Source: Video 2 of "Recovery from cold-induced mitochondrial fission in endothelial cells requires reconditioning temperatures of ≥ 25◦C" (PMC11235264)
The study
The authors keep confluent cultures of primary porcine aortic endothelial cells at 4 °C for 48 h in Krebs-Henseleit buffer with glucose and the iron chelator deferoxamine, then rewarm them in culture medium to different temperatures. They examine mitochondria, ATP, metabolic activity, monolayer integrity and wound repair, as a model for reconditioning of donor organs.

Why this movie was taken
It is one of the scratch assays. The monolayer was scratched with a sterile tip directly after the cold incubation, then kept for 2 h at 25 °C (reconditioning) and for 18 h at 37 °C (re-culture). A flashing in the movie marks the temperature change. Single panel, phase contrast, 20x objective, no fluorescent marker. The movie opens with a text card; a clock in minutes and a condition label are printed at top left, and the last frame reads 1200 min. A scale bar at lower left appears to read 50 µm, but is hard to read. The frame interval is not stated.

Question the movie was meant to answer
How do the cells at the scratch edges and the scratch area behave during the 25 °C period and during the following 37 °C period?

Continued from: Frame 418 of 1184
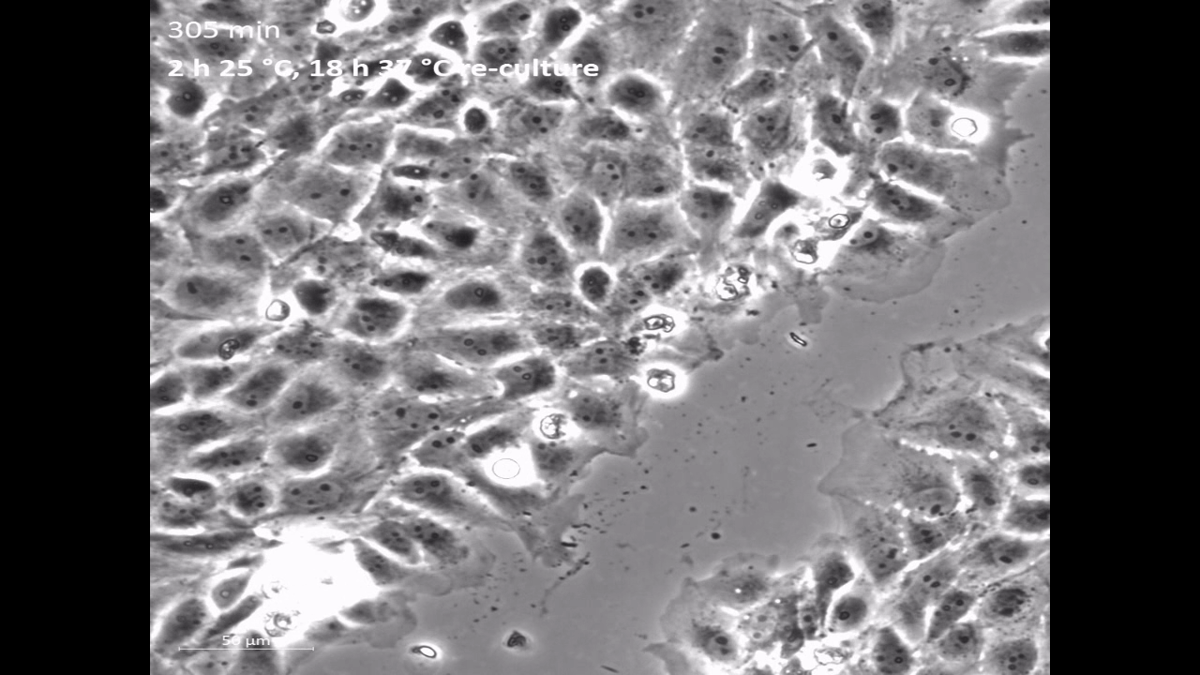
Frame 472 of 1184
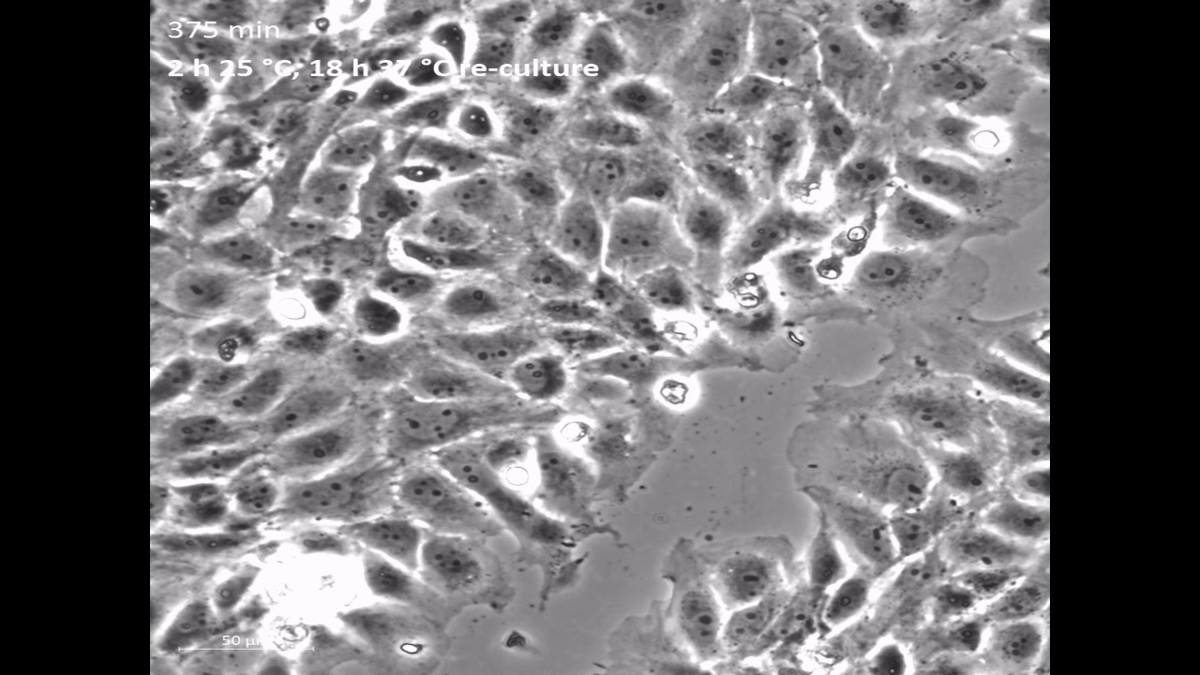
The two endothelial fronts now meet, so the open lane is divided by a first bridge. Beyond the granular clumps, lamellae from both sides extend until, by 375 min, their thin margins touch or overlap with no clear gap left. VE-cadherin contacts would normally form here and suppress further protrusion, but no mature junction is visible yet. Elsewhere the opposite front gains about 10-15 µm, while other margins lag, so closure proceeds from its most advanced points.

Cell bodies keep following. Beside the central clump, a thin lamella leads from about 320 min and a dark cell body appears behind it by 340 min, so cells pass around or beneath this debris. Near the lower bright sphere, a cell elongates steeply toward the gap, consistent with traction at its front.

Behind the opposite front, another cell divides: it rounds from about 325 min, shows separated bright chromosome masses at 345 min and is two daughters by 355 min, which spread by 375 min. Division thus continues at 37 °C, but away from the closing margin.

A large swollen cell collapses by about 330 min and neighbours close around its remnant. The cell I watched for mitosis instead narrows to a wedge, making contraction or crowding likelier.

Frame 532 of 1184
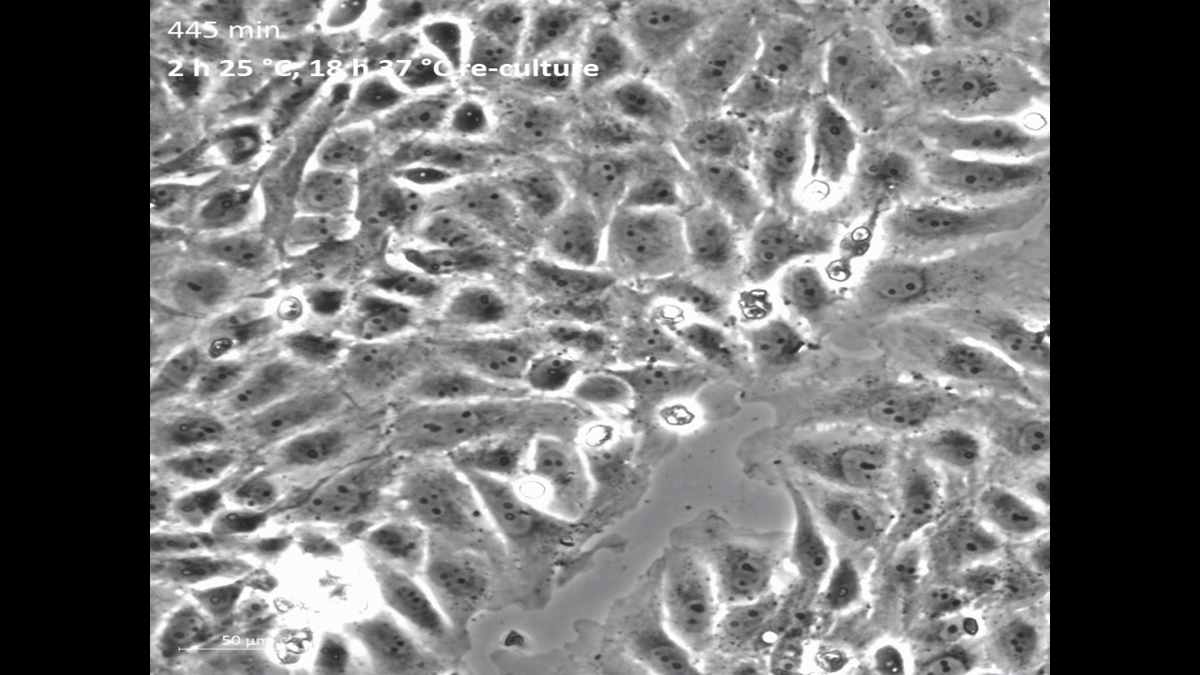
The endothelium now turns its first bridge into a broad, cell-filled closure. At 375 min a bare bay still opened beside that bridge. By about 400 min, a lamella from the granular clump reaches the opposite front and seals the bay's mouth, and the enclosed hole shrinks to a thin sliver by 445 min. Thin, irregular lamellae cover it from its margins, so Rac/Arp2/3-driven crawling probably dominates. An actomyosin purse string cannot be excluded, because cables are invisible here.

Beyond the bridge, several border cells stretch into long bodies pointing into the gap, and the visible lane there largely fills. Their elongation fits front traction against adhesions and cell-cell contacts behind. No division is apparent in the closing region, so spreading and migration best explain the gain. The remaining lane narrows more slowly, though lamellae advance on both sides. The granular clumps stay in place while flat cells close around them, again suggesting little obstruction.

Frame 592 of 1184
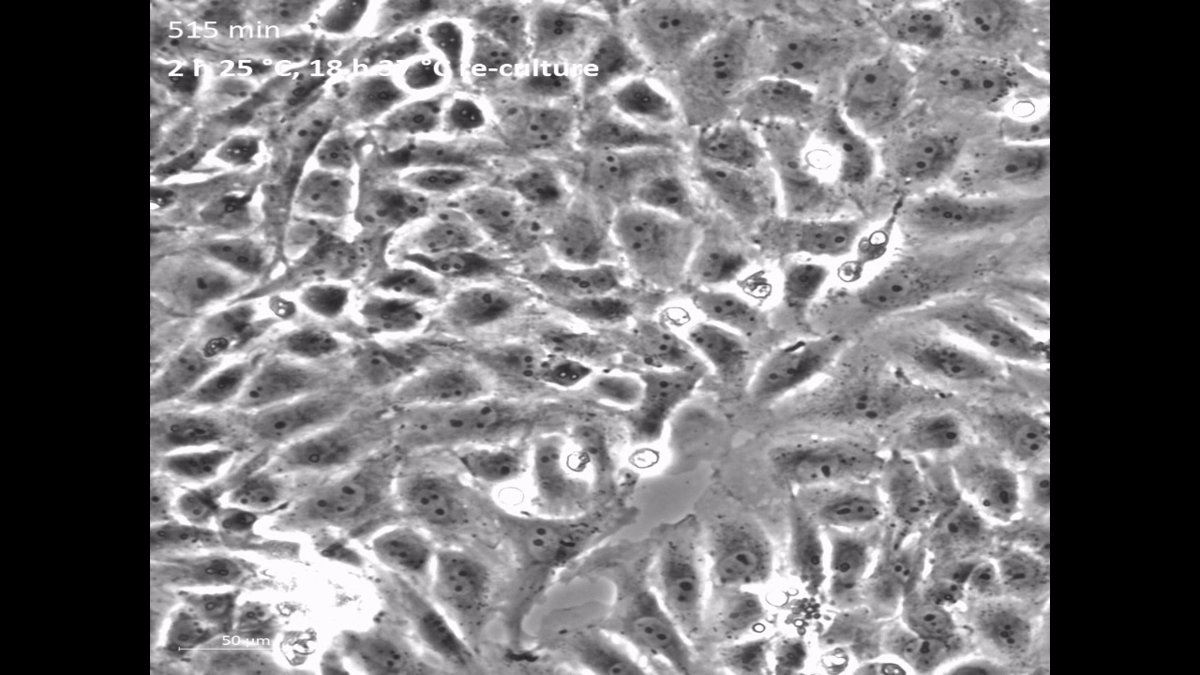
The endothelium now seals the remaining lane by splitting it into pockets. Around 450-465 min, a tapered process and thin lamellae from opposite fronts meet near the lane's lower end, creating a second bridge. By 515 min only two small, bare pockets remain, about 20-30 µm across their short axes. Their lobed, lamellar margins again favour crawling, probably Rac/Arp2/3-driven, over a purse string.

The broad lamella on the longer stretch of the opposite front gains most from 485 to 515 min and joins a rounded one from the other side. Cell bodies follow: a border cell beside the first bridge stretches into a spindle with a dark rod on it, while another wedges its dark body toward the gap, consistent with traction at the front. I see no clear division here.

The vacuolated clumps shift with their neighbours, probably carried by them. Behind the opposite front, a bright, blistered cluster appears by 515 min, probably a late cell death, although settling debris is possible; the surrounding sheet stays continuous.

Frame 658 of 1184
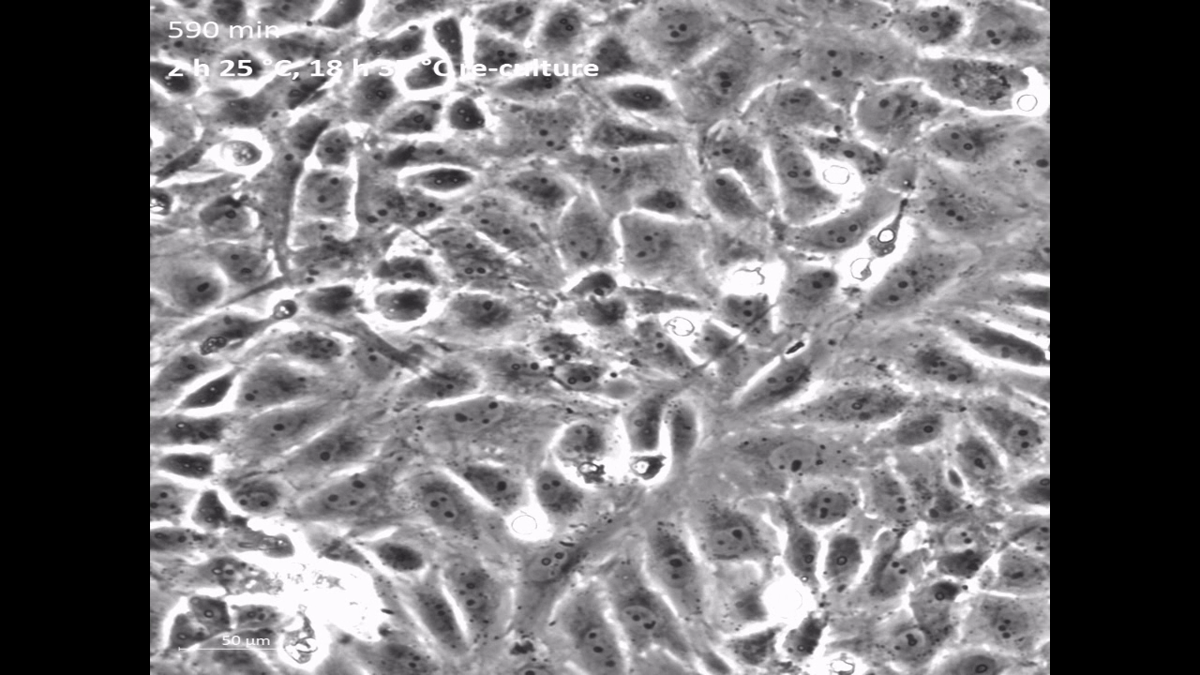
The endothelium now completes closure: both remaining pockets fill by about 565-575 min, roughly seven and a half hours after the switch to 37 °C, and no bare substrate can be resolved by 590 min. The larger pocket shrinks quickly to about 535 min, then ends as a narrow, ragged slit under thin lamellae. A purse string would usually give a smoother, rounder hole, so this strengthens the case for crawling.

Covering comes before filling. A pale, rounded lobe at the pocket's upper margin darkens from 530 min and becomes a thick, elongated cell body by 565 min, as its contents move into ground its margin already held. The rest of the former lane remains thin lamella with few nuclei, so the wound is covered but not yet at normal cell density, and junction maturity and barrier function remain unknown.

The vacuolated cells by the closed seam collapse to dark, granular remnants, and the blistered cluster becomes a bright mass, supporting late death; the surrounding sheet stays continuous. I see no clear division in the closing area.

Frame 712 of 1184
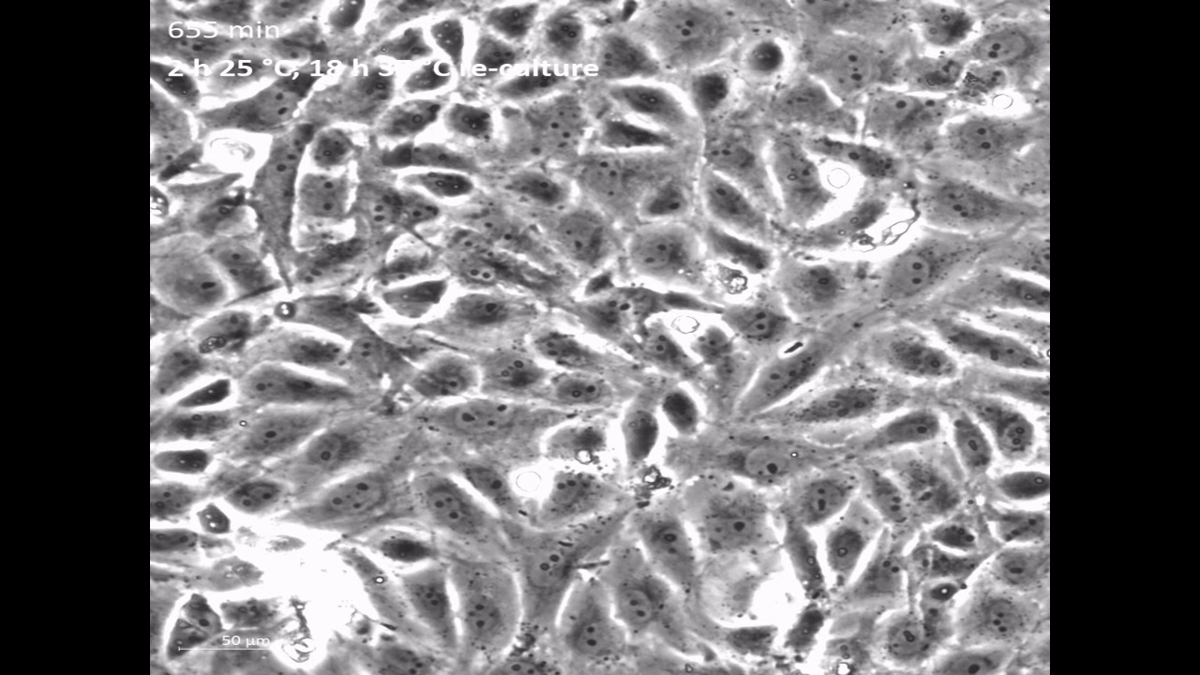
The endothelium now shifts from closing the wound to consolidating the sheet, and cells within it divide. The former lane stays covered, with no gap reopening, so adhesions and cell-cell contacts evidently hold against tension. The closure has not matured: the cells along the seam remain elongated, and the spindle cell carrying the dark rod barely advances. This fits contact inhibition of protrusion, probably through VE-cadherin, although junctions are not labelled.

Two divisions occur behind the front. Near the far end of the seam, a cell carries two bright chromosome bars at 610 min and is two daughters by 620 min. Well behind the seam, a flat cell loses its nucleoli by about 605 min, lines up its chromosomes at 620-625 min and has two separate chromosome sets by 635 min. One of its daughters is the compact, rounded cell seen at 655 min. Both start as spread cells, so these are probably fresh entries into mitosis at 37 °C.

Late losses continue too. A broad, granular cell retracts and condenses into a dark clump, the blistered mass shrinks, and a stretched, vacuolated body loses its long tail. Neighbours probably extrude such failing cells while preserving continuity, but whether cold or tip injury killed them remains unclear.

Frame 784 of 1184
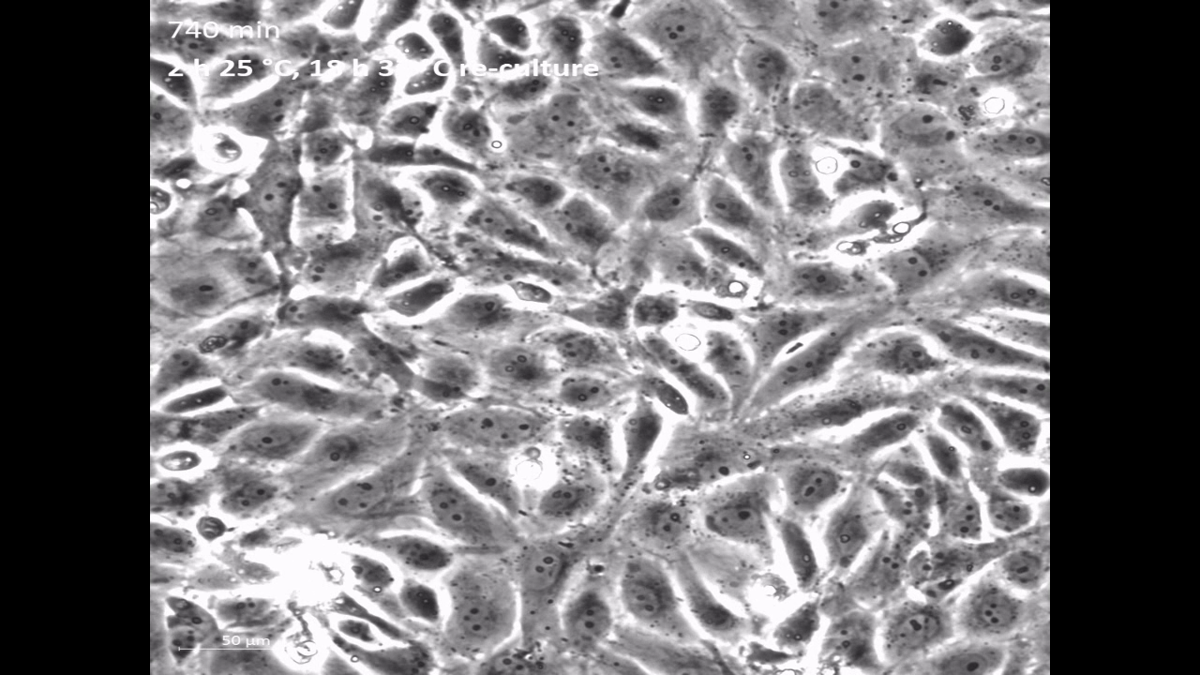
The endothelium keeps consolidating: no gap reopens, and cells continue to divide and rearrange along the covered seam. Beside the vacuolated remnant, two cells lengthen into parallel wedges pointing into it, while the spindle cell carrying the dark rod stays put. Thick cell bodies are therefore still entering the thin lamellar cover locally, probably by actomyosin traction against neighbours, although contact restrains most movement.

One elongated cell near the seam very probably divides. Bright specks replace its nucleoli from about 680 min and gather toward one end by 710-715 min, and two separate rounded bodies lie there at 725 min. One stays attached to a long, thin process, probably a retraction fibre that keeps its hold on the substrate. Both flatten and become less refractile by 740 min.

The daughters of the earlier division far behind the seam also recover: the rounded one widens and shows nucleoli again by 690-705 min, so it has returned to interphase. Other cells do shrink into compact, vacuolated spindles, through failure or crowding, and the older blistered remnant dwindles further. Another cell far behind the seam stays rounded from about 695 min with no visible chromosome separation; its fate is open.

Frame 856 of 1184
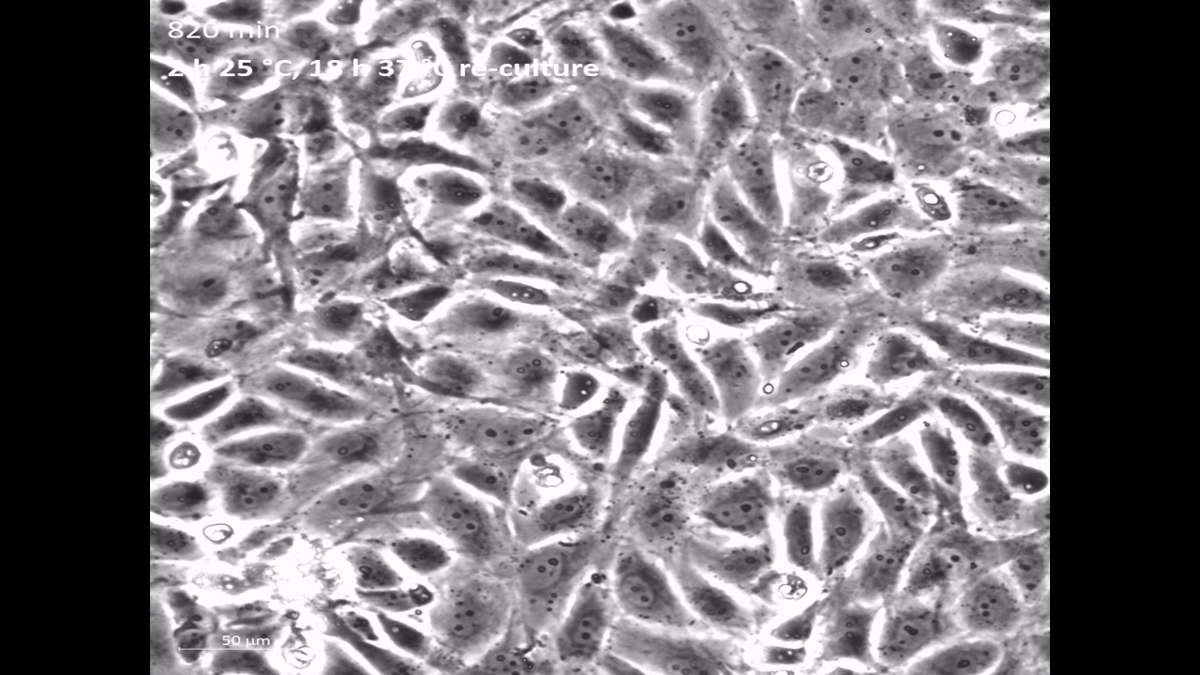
The endothelium stays continuous while cells divide, die and exchange positions, so coverage is now maintained by turnover rather than stillness. On the other side of the seam, a long cell divides: its chromosomes form a bar across the middle at 775-785 min, two sets lie apart at 795 min, and two shorter daughters are separate by 800-810 min. Far behind the seam, a second cell lines up its chromosomes at 740-750 min, holds two sets at 760-765 min and becomes two bodies by 775 min. Both round up only slightly, so they divide while largely spread between neighbours, and the sheet does not open. They were elongated or flat beforehand, which suggests recent entry into mitosis rather than arrest left over from the cold.

The compact, vacuolated cell at the tip of one wedge shrinks to a dark splinter by about 780 min and can no longer be followed by 810 min, while the wedge lengthens past that spot. This supports loss of a failing cell, probably by extrusion or collapse, with its neighbour crawling into the space.

The dark rod stays put, so it may be stuck to the substrate. Another cell near the seam contracts and stays compact, and the rounded cell far behind regains an angular outline without dividing.

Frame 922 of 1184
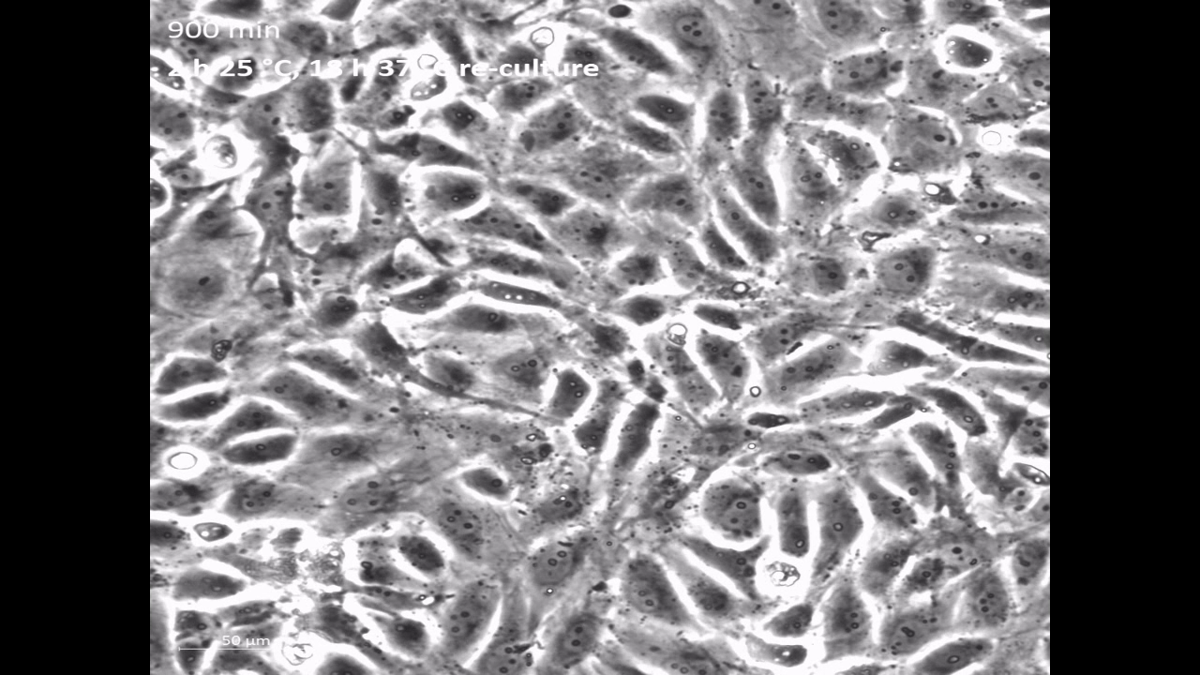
The endothelium stays continuous while it clears more failing cells and neighbours take over their ground. Among the cells to one side of the closed seam, a bright, vacuolated body shrinks from about 835 min and is gone by about 870 min, leaving a spread cell with clear nucleoli there. Two small vacuolated spindles nearby dwindle to dark splinters, and the vacuolated remnant by the paired wedges gives way to flat cells and dark granules. Extrusion, detachment or engulfment could each remove such remains; phase contrast cannot tell which.

Contractile state also keeps shifting between cells. Two neighbours beyond the seam become more compact, one rounding with fine fibres along its margin, probably retraction fibres where adhesions still hold. On the opposite side, a large flat cell widens further, and a compact cell near the wedges lengthens and partly relaxes. I see no chromosome separation, so spreading rather than division probably preserves coverage here.

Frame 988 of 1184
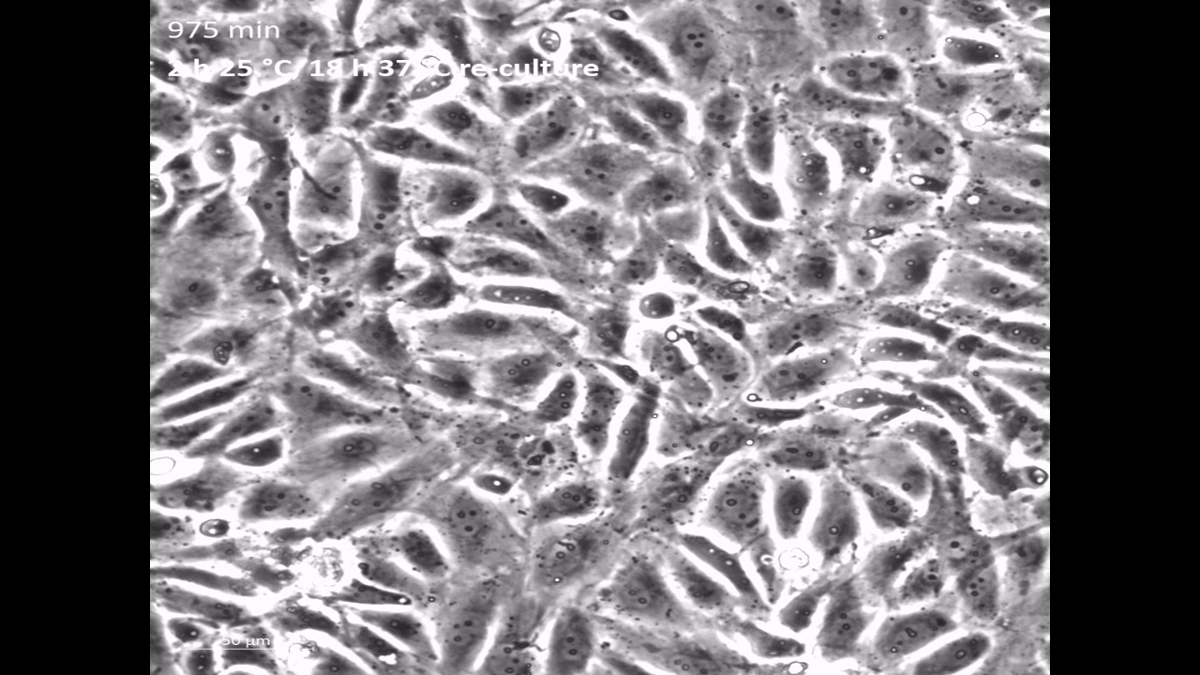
The endothelium stays closed, but failing cells keep drawing in or being replaced by their neighbours. Behind the seam, a patch of granular wreckage condenses into a bright, rounded mass between about 935 and 975 min. A large flat cell meanwhile lengthens and pushes one end toward it, and neighbours on its far side stretch into slender bodies. Traction by these neighbours, possibly with extrusion, could compact the dead material while keeping the area covered.

A compact cell between this area and the seam keeps a recognisable nucleus until about 950 min, then becomes ragged and breaks into dark patches by 975 min, probably dying. Two others shrink around bright vacuoles; their fate is open. Further back, broad oval cells become narrow, parallel bodies, consistent with local pulling or crowding.

One cell close to the seam rounds up strongly by 925 min and stays round for 50 minutes. It could be in mitosis, but I see no chromosome separation; contraction or detachment remains possible.

